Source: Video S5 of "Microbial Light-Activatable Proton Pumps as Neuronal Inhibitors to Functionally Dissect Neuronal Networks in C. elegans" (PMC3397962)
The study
The authows express light-driven proteins in chosen neurons of the nematode C. elegans and use coloured light to activate or hyperpolarize them while filming behaviour.

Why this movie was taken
To test two-colour control of the circuit of ASH, a sensory neuron for noxious stimuli. One freely moving young adult is kept in view by a motorised stage, so the background can shift. It carries ChR2::YFP (blue light activates) in ASH and Arch::mCherry (a proton pump driven by green light, meant to inhibit) under the glr-1 promoter, in command interneurons and other cells, in a lite-1 background. The card reads strain ZX1125; the paper lists this genotype as ZX1124. A projector puts blue (435–475 nm) and green (543–593 nm) light on the head. In the related experiments blue lasts 1, 2.5 or 4 s and green 1 s, starting 1.5 s after blue onset; the durations used here are not stated. Layout: title card with worm diagram, then the recording, with an overlaid red velocity trace (mm/min against s; negative means backward). Individual neurons are not resolved in the recording. No scale bar; frame rate not given.

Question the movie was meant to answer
How, if at all, do the worm's direction, speed and body posture change around the light pulses?

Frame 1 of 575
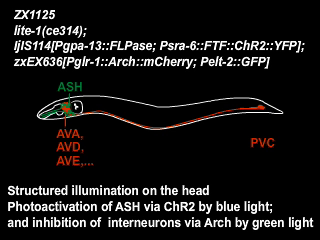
The system is the escape circuit of *C. elegans*. ASH, a paired sensory neuron with endings at the nose, detects noxious chemicals, high osmolarity and touch. From other work, it releases glutamate and peptides onto interneurons including AVA, AVD and AVE, which drive A-type motor neurons along the ventral cord and reverse the body wave. AVB and PVC favour forward crawling through B-type motor neurons.

Here light replaces the stimulus. The gpa-13 and sra-6 promoters overlap in ASH, so FLPase should switch on ChR2 there alone, and blue light should depolarize it. Green light should make Arch pump protons out of glr-1 cells and hyperpolarize them, testing whether ASH-evoked backing needs those cells. Because glr-1 is also active in AVB, RIM and head motor neurons such as RMD, green light could affect forward drive and head bending too. The diagram puts PVC's cell body in the tail, outside head illumination, though its axon reaches the nerve ring. The lite-1 mutation removes much of the worm's own blue-light avoidance, and elt-2::GFP, normally intestinal, probably just marks transgenic animals.

No animal is on view yet: this card shows only the genotype and the circuit plan, so the worm's baseline direction, speed and posture remain unknown.

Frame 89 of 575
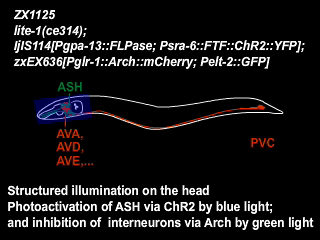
The circuit is still only a diagram, with no worm or behaviour on view, but the card now shows the planned order of stimuli: blue light on the head, green added on top of blue, then blue alone again. ASH should therefore stay depolarized through ChR2 throughout, while Arch hyperpolarizes the illuminated glr-1 neurons only in the middle phase.

This order separates sensory drive from its relay. If those neurons carry the signal, backing started by ASH should weaken or stop when green arrives. It could resume when green ends, because Arch pumping stops quickly in the dark, although ChR2 desensitization or ASH adaptation might make the rebound weaker.

The drawn light patch ends just behind the pharynx, so it covers the nerve ring and the command-neuron cell bodies but spares most of the ventral cord. Blue may also drive Arch weakly. The card's timing need not match the real pulses.

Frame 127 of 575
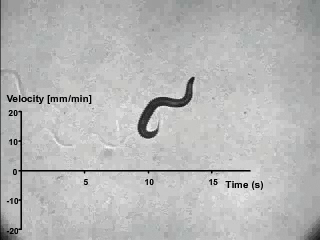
The worm is now on view, and its motor circuit is holding an ordinary crawling posture before any visible stimulus. Bends alternate along the body, as expected when ventral-cord motor neurons contract body-wall muscle on one side and relax it on the other. The blunter end is probably the head and the thin, whip-like end, curled into a hook, the tail. The deep posterior bend may be left over from a sharp turn, because in forward crawling the rear of the body follows the path the head has taken.

Wavy grooves in the agar beside the worm fit earlier undulatory crawling, possibly its own, but one frame cannot show which way it is moving now. No light patch lies on the head and the velocity trace has not begun. ASH and the glr-1 neurons are therefore presumably undriven by the projector, making this the reference posture for judging any reversal.

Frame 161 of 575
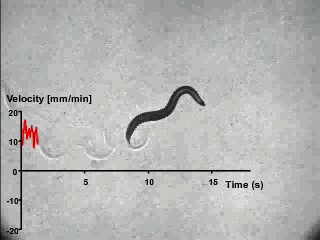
The worm is crawling forward, so its motor circuit is in the forward state before any visible stimulus. The velocity trace stays positive, at roughly 8–17 mm/min over about 1.3 s. Its rapid jitter is probably tracking noise, since the body never pauses.

The head swings from one side to the other, and the neck behind it forms a new bend that the following body takes up. Meanwhile the tail slides out of its deep hook and leaves that curve as a groove in the agar. This confirms the head–tail assignment and shows that the hook was an inherited part of the path, though not whether a sharp turn made it.

Underneath, AVB and PVC are probably favouring B-type motor neurons, while head motor neurons shape each swing and stretch feedback helps pass the bend backward. No light patch is visible, so this gives the missing baseline: steady forward movement with free head bending, against which any reversal or loss of bending can be judged.

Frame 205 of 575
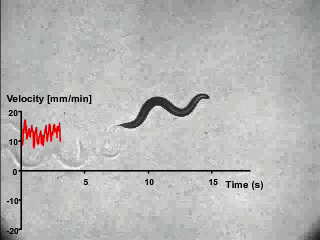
The worm stays in the forward state, with no light patch visible on its head. ASH is therefore presumably still undriven and the glr-1 neurons uninhibited. Velocity remains positive, mostly about 8–16 mm/min out to roughly 3 s, with no sustained slowing or pause, so this extends the baseline.

The interval covers most of one undulation cycle. The head, at first bent to one side, straightens, swings strongly to the other, and its tip now turns back. The bends this creates shift toward the tail relative to the body as the worm advances along them. Head motor circuits, probably including glr-1-expressing RMD, start each bend, and B-type motor neurons pass it on, with AVB probably sustaining forward drive.

The tail has left the hook entirely, and the grooved curve stays behind in the agar. The remaining bends are shallower and more even, so the deep curl belonged to the earlier path and is not a standing tail posture.

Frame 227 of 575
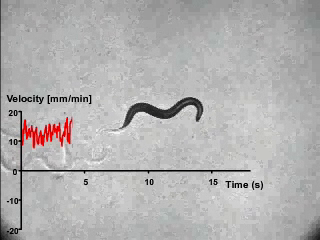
The worm is still crawling forward, and its head is now making a deeper bend than those further back. The head tip keeps turning the same way until the head and neck form a hook, with the nose pointing across the line of travel and slightly back toward the body. The tail follows the body's track and leaves a fresh groove, so the wave is still running head to tail.

Head and neck muscles on the inner side are probably held contracted longer than in a shallow swing, driven by head motor neurons such as RMD and SMD. This could be a large ordinary swing or the start of a steering turn; whether the body follows it will tell.

Velocity swings between about 8 and 18 mm/min out to 4 s without a lasting change, and no light patch is visible. The bend is therefore probably spontaneous, and a deep head bend alone cannot later be taken as a response to ASH.

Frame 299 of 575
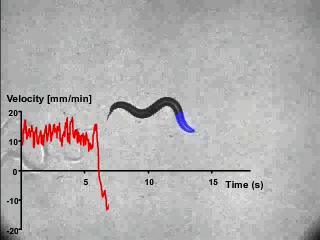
The escape circuit has switched the worm from forward to backward crawling within about 0.4 s of blue light reaching its head. Before that, the head swings back the other way and the neck carries the deep bend on, so the hook was a large ordinary swing, not a sharp turn; bends run tailward at about 0.2 body lengths/s.

The head has just begun another swing when blue arrives near 5.5 s. The swing deepens, but the bends behind it slow almost at once and reverse at about 5.8–5.9 s, and the head straightens and withdraws. The velocity trace smooths or lags this: it sags to about 7–10 mm/min around blue onset, rises briefly to 15 when the bends have already slowed, and crosses zero only near 6.1 s. That rise is therefore not faster crawling. Velocity then falls to about −13 mm/min as the tail curls back toward its old path and bends run tail to head.

ChR2 is probably depolarizing ASH, which recruits AVA, AVD and AVE and hence A-type motor neurons while forward drive falls. Any blue-driven Arch current does not prevent this. One trial cannot exclude coincidence or residual light avoidance. Green has not yet appeared.

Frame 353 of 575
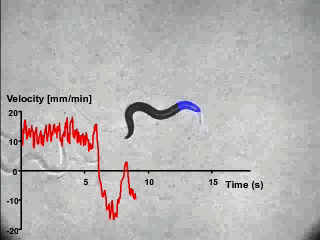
The escape circuit loses its backward drive while green light is added to blue, then regains it once blue is alone again. Green arrives near 7.0 s, when tail-to-head bends are running at about 0.3 body lengths/s. They keep running for about 0.3 s, then stop by about 7.5 s and stay put until about 8.4 s. The rear of the body does not move against the agar and its bends do not flatten, so this is a stalled wave and not limp muscle or forward crawling. The velocity trace shows the stop late, decaying from about 7.4 s to zero near 8.1 s; its brief peak of about +3 comes just after green ends, with the body still at rest.

Green ends near 8.1 s, and about 0.3 s later bends again run tail to head, at once near their earlier speed. The head withdraws, leaving a groove beyond the nose, while the tail forms a new bend, although the trace reads only −7 to −10 mm/min.

Arch is probably hyperpolarizing AVA, AVD and AVE, blocking the relay while ASH stays driven. Silencing AVB too may explain why forward movement does not take over. The quick rebound fits Arch switching off; in other work, worms with Arch in all neurons stopped and resumed promptly with the light (PMC3357435). Other glr-1 cells may contribute, and one trial cannot exclude a coincidental pause.

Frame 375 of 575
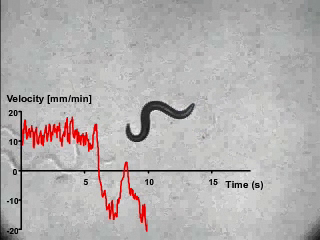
The escape circuit holds full backward drive and keeps it after blue light ends. With ASH still illuminated, velocity goes from about −10 to −17 mm/min by roughly 9.4 s. The head goes dark near 9.5 s, yet after a brief dip to about −11 the worm reaches −20 near 9.9 s. The bends themselves run at about 0.25–0.3 body lengths/s on average, with no sustained slowing when the light goes off, and close to their pace before green. Backing is therefore not visibly limited by ChR2 desensitization or ASH adaptation, and the release of the glr-1 neurons looks essentially complete.

The tail leads into a deepening hook, while the bend at mid-body shifts into the neck and carries the head from one side to the other. The wave therefore runs tail to head, as expected when A-type motor neurons dominate.

ChR2 current should decay within tens of milliseconds of darkness, so backing probably persists through lingering AVA activity, recurrent coupling or peptide release. Blue lasted about 4.0 s, and green about 1.1 s starting 1.5 s after blue onset, consistent with the longest protocol.

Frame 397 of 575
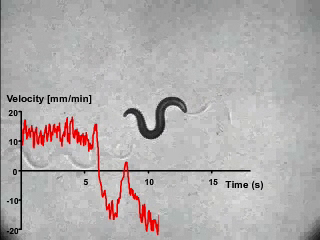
The escape circuit now sustains strong backing without light. More than a second after blue ended, with no light patch on the head, the worm still reverses at about −14 to −21 mm/min out to 10.8 s. The bends run at about 0.26 body lengths/s, close to their pace late in the first reversal, so the drive holds steady and need not have grown. Lasting ASH-triggered backing therefore does not need continuous ChR2 current, which favours a persistent command state, probably AVA activity and its coupling to A-type motor neurons, although slow ASH signalling could contribute.

The wave itself is intact: the tail's hook shifts toward mid-body, the tail swings into the opposite bend, and the former neck bend reaches the head, turning its tip to the other side. This takes about 0.9 s, roughly a third of a cycle, with bends clearly deeper than in the first reversal. The head withdraws, leaving a groove ahead of the nose, and makes no obvious swings of its own. In other work, tyramine from RIM, itself a glr-1 cell, suppresses head swings during reversals (PMC8932558); that could apply here but is not tested.

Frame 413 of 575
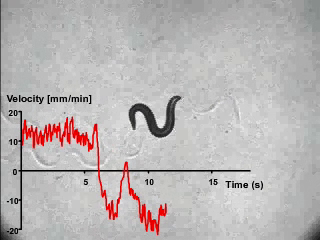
The escape circuit still holds the worm in reverse about 2 s after blue light ended, with no clear loss of backward drive. Velocity rises from about −21 mm/min to between −11 and −15 by roughly 11 s and stays there to about 11.4 s, but the bends keep running forward along the body at about 0.3 body lengths/s, as fast as before. The rhythm and propagation set by the motor circuit have therefore not slowed, and nothing here resembles the stop under green light.

Bends still run from tail to head: the tail curls into a deep new hook, while the neck arch moves forward out through the head, leaving only the tip bent. A-type motor neurons are probably still driving the wave fully. The lower velocity may instead come from posture: the body is now folded so deeply that head and tail lie only a little over half a body length apart, so movement along the winding track could yield less net displacement. The body has neither resumed forward crawling nor begun a sharp turn led by the head.

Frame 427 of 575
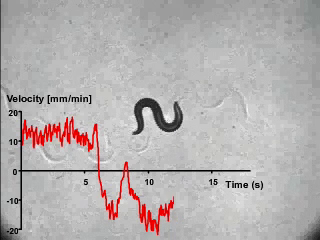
The escape circuit still drives the worm backward about 2.5 s after blue light ended. Velocity dips briefly to about −17 mm/min near 11.5 s, then drifts to roughly −9 to −11 by 12 s, about half its peak, and the body's net progress over the agar also falls. Yet the bends still run tail to head at about 0.25 body lengths/s, within the range seen since backing resumed. The lost speed need not mean a fading command: the body is at its most folded so far, with head and tail about half a body length apart, so each wave probably carries the worm less far.

The wave remains ordered: the hook's arch shifts toward mid-body, the tail swings into the opposite bend, and the next bend moves into the neck, turning the head tip from one side to the other as it withdraws. A-type motor neurons probably still set the direction, with AVA active; a modest decline in its activity cannot be excluded from behaviour alone. The curved head fits the arriving backward wave; whether it is also preparing a turn cannot yet be told. Forward crawling has not resumed.

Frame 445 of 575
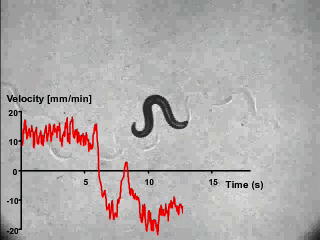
The escape circuit keeps the worm in reverse about 3 s after blue light ended, with its wave rhythm unchanged. Velocity returns from roughly −9 or −10 mm/min near 12 s to between −11 and −15 by 12.7 s, while bends go on running tail to head at about 0.27 body lengths/s. Net speed thus varies with how the body is folded, whereas wave propagation has stayed nearly constant since backing resumed. This points to a command state that is held, not one that steadily decays.

The tail curls into a new hook as the worm backs. The head withdraws along its own curve, leaving a groove beyond the nose. The neck bend runs out through the head, which opens instead of curling tighter, so its earlier curve was the arriving backward wave and not the start of a turn. A-type motor neurons probably still drive this wave, with AVA lastingly active; lingering ASH signalling could also contribute.

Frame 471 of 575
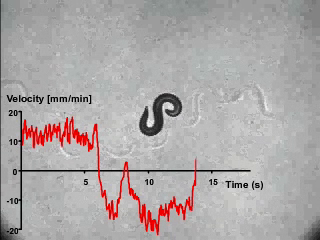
The escape circuit is ending its reversal about 4 s after blue light ended, and the worm seems to be starting a sharp turn. Backing continues at roughly −9 to −16 mm/min until about 13.4 s. Velocity then climbs steeply, crossing zero near 13.7 s and reaching about +4, with no light patch on the head.

The head straightens, then bends the opposite way and curls into a tight hook toward the body. It bends in the same direction as the neck arch, so the arriving backward wave may contribute, but the hook keeps tightening as backing fails and the bends behind it nearly stop moving. During the green-light stall the posture simply froze; here head and neck muscles actively contract.

AVA activity is probably collapsing while head and neck motor neurons such as SMD and RIV drive the curl. In other work, long ASH-evoked reversals often end in ventral omega turns, but ventral cannot be identified here. The positive value may partly reflect reshaping of the body; forward crawling is not yet established.

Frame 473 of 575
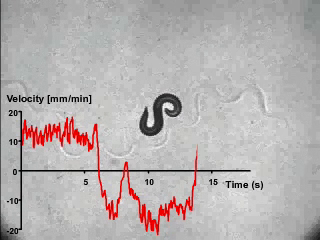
The motor circuit has left the backward state, but the worm has barely changed posture in this interval of less than 0.1 s. Velocity goes on climbing, from about +4 to +9 mm/min near 13.8 s. That already exceeds the brief +3 peak seen just after green light ended, when the body was at rest, so this is more than the earlier stall. At such speeds the worm would advance only about a hundredth of its length in this time, so the nearly fixed bends do not contradict the trace, but neither do they confirm forward crawling.

The head keeps its tight hook toward the body, which suggests that the head and neck muscles on the inner side stay contracted while the direction switches. A-type drive is probably giving way to AVB and B-type motor neurons. Whether the body will follow the hook and complete a sharp turn is still open.

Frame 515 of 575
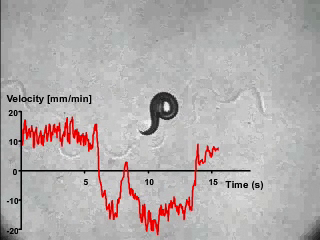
The motor circuit has committed the worm to forward movement through an omega-like turn. The head hook closes until the nose meets the mid-body, then the head appears to slide along the body's flank. Meanwhile the tail is drawn out of its deep bend along the track, so the body is following the head and the forward state is now established.

Velocity falls from its +9 mm/min peak to about +2 to +4 until roughly 14.4 s, then holds near +5 to +8 out to 15.5 s, about half the baseline. The peak therefore probably included reshaping by the curling head, and contact with its own body and the tight curvature may limit speed now.

AVB and B-type motor neurons probably push the body forward, while SMD and RIV, or similar head and neck motor neurons, keep the inner muscles contracted. In other work such turns point the escaping worm in a new direction; here the head has not yet emerged, so its new heading is unknown.

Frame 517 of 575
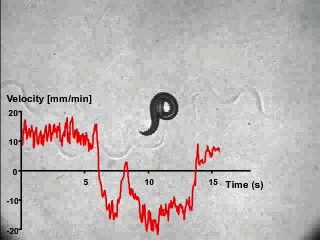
The motor circuit stays in the forward state with the omega-like coil closed, and the worm does not visibly change posture in this interval of less than 0.1 s. Velocity dips only from about +7 to +6 mm/min, which is within the trace's usual jitter. It remains clearly positive, so this is no return to backing and no stall like the one under green light.

The head still lies against the body's own flank, and the tail keeps its shallow hook. The inner head and neck muscles are therefore probably still contracted while B-type motor neurons push the body round behind them. No light patch is visible, so the turn is continuing without projector drive to ASH or the glr-1 neurons. Whether the head will slide free, and in which direction, is still open.

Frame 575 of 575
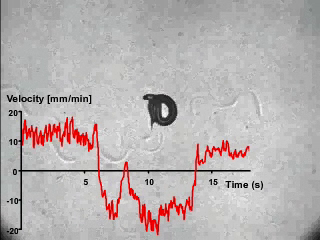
The motor circuit carries the forward state through to the end of the turn, and the head now breaks out of the coil. The tail is steadily drawn up along its track while the head slides along the flank, then crosses the body and emerges beyond it within the last second or so. Velocity stays positive, reaching about +10 mm/min near 16 s, falling to +4 to +6, and ending near +8, still below baseline.

The emerging head bends opposite to the coil, so the one-sided contraction is probably giving way to alternating head swings, with B-type motor neurons passing the coil's bend tailward. The body has not uncoiled, so the final heading remains open.

Overall, blue light was followed by reversal, added green by a near-stop, and blue alone by renewed backing that outlasted the light before this turn. That fits glr-1 neurons relaying ASH's signal, but one trial cannot identify which cells matter or show that the light caused the turn.

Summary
ASH normally reports noxious stimuli to command interneurons such as AVA, AVD and AVE, which drive backward crawling through A-type motor neurons. Here, ChR2 lets blue light excite ASH, while green-driven Arch should hyperpolarize glr-1 neurons in the head.

The worm crawled forward at about 8–18 mm/min until blue reached its head near 5.5 s. Its bends reversed at about 5.8–5.9 s (the velocity trace crosses zero near 6.1 s), and it backed at about −10 to −17 mm/min. Green was added at 7.0 s; the bends stopped by about 7.5 s and stayed fixed until about 8.4 s, although the trace reaches zero only near 8.1 s. Green ended near 8.1 s, and backing resumed about 0.3 s later under blue alone. It outlasted blue, which ended near 9.5 s, with bends running at a nearly constant 0.25–0.3 body lengths/s until about 13.2 s; the trace peaked near −21 mm/min at 10.7 s and crossed zero at 13.7 s. The worm then curled its head into an omega-like turn and moved forward at roughly half its baseline speed; its head emerged from the coil by 17.9 s.

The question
The movie answers partly: the behaviour is clear, its cellular cause is not. Blue was followed within about 0.4 s by a switch from forward to backward crawling (frame 299). Adding green stopped the worm within about 0.5 s, its bends frozen, neither flattened nor running forward; the trace's brief +3 peak came just after green ended, with the body at rest (353). Blue alone restored backing at about its earlier wave speed (353, 375), which outlasted the light (397–445) and ended in a sharp turn (471–575).

This fits glr-1 neurons relaying ASH's signal. In a companion movie, one worm with ChR2 in ASH and ASI but no pump backed through a 3 s blue pulse without a mid-pulse stop. Still, one trial here without green-only, no-retinal or Arch-negative controls cannot exclude coincidence, direct effects of green light or other glr-1 cells.

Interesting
1. Backing continued for about 4 s after blue ended with no slowing of the wave; the lower net velocity after 11 s came with deeper folding. The pump-free worm also backed for nearly 2 s after its pulse and then turned, so persistence need not be a rebound from Arch. The drive may persist in AVA and its partners or in slow ASH signalling. The persistence is clear; the mechanism is a guess. Calcium imaging of ASH and AVA, or green pulses given after blue ends, could separate these.

2. Under green the worm stalled in a bent posture and did not resume forward crawling. In another companion movie, a worm with the pump Mac in glr-1 cells also halted, for most of a 3 s blue pulse, and crawled forward again only when light ended. Silencing AVB as well as the backing neurons could explain both. I am fairly sure of the stall, unsure of the cause. Arch restricted to AVA/AVD/AVE or to AVB, with longer pulses, would test this.

3. Bends were about 1.4 times deeper in late backing (397) than in the forward run (205), but not in the first second of backing (299), and a tight omega-like turn followed. Excitation may build up during a long reversal and prime turning; in other work, omega turns are likelier after long reversals (PMC3614513). I am sure of the deeper bends, but the link to the light is weak. Curvature measurements and turn frequencies across many lit and unlit worms would test it.

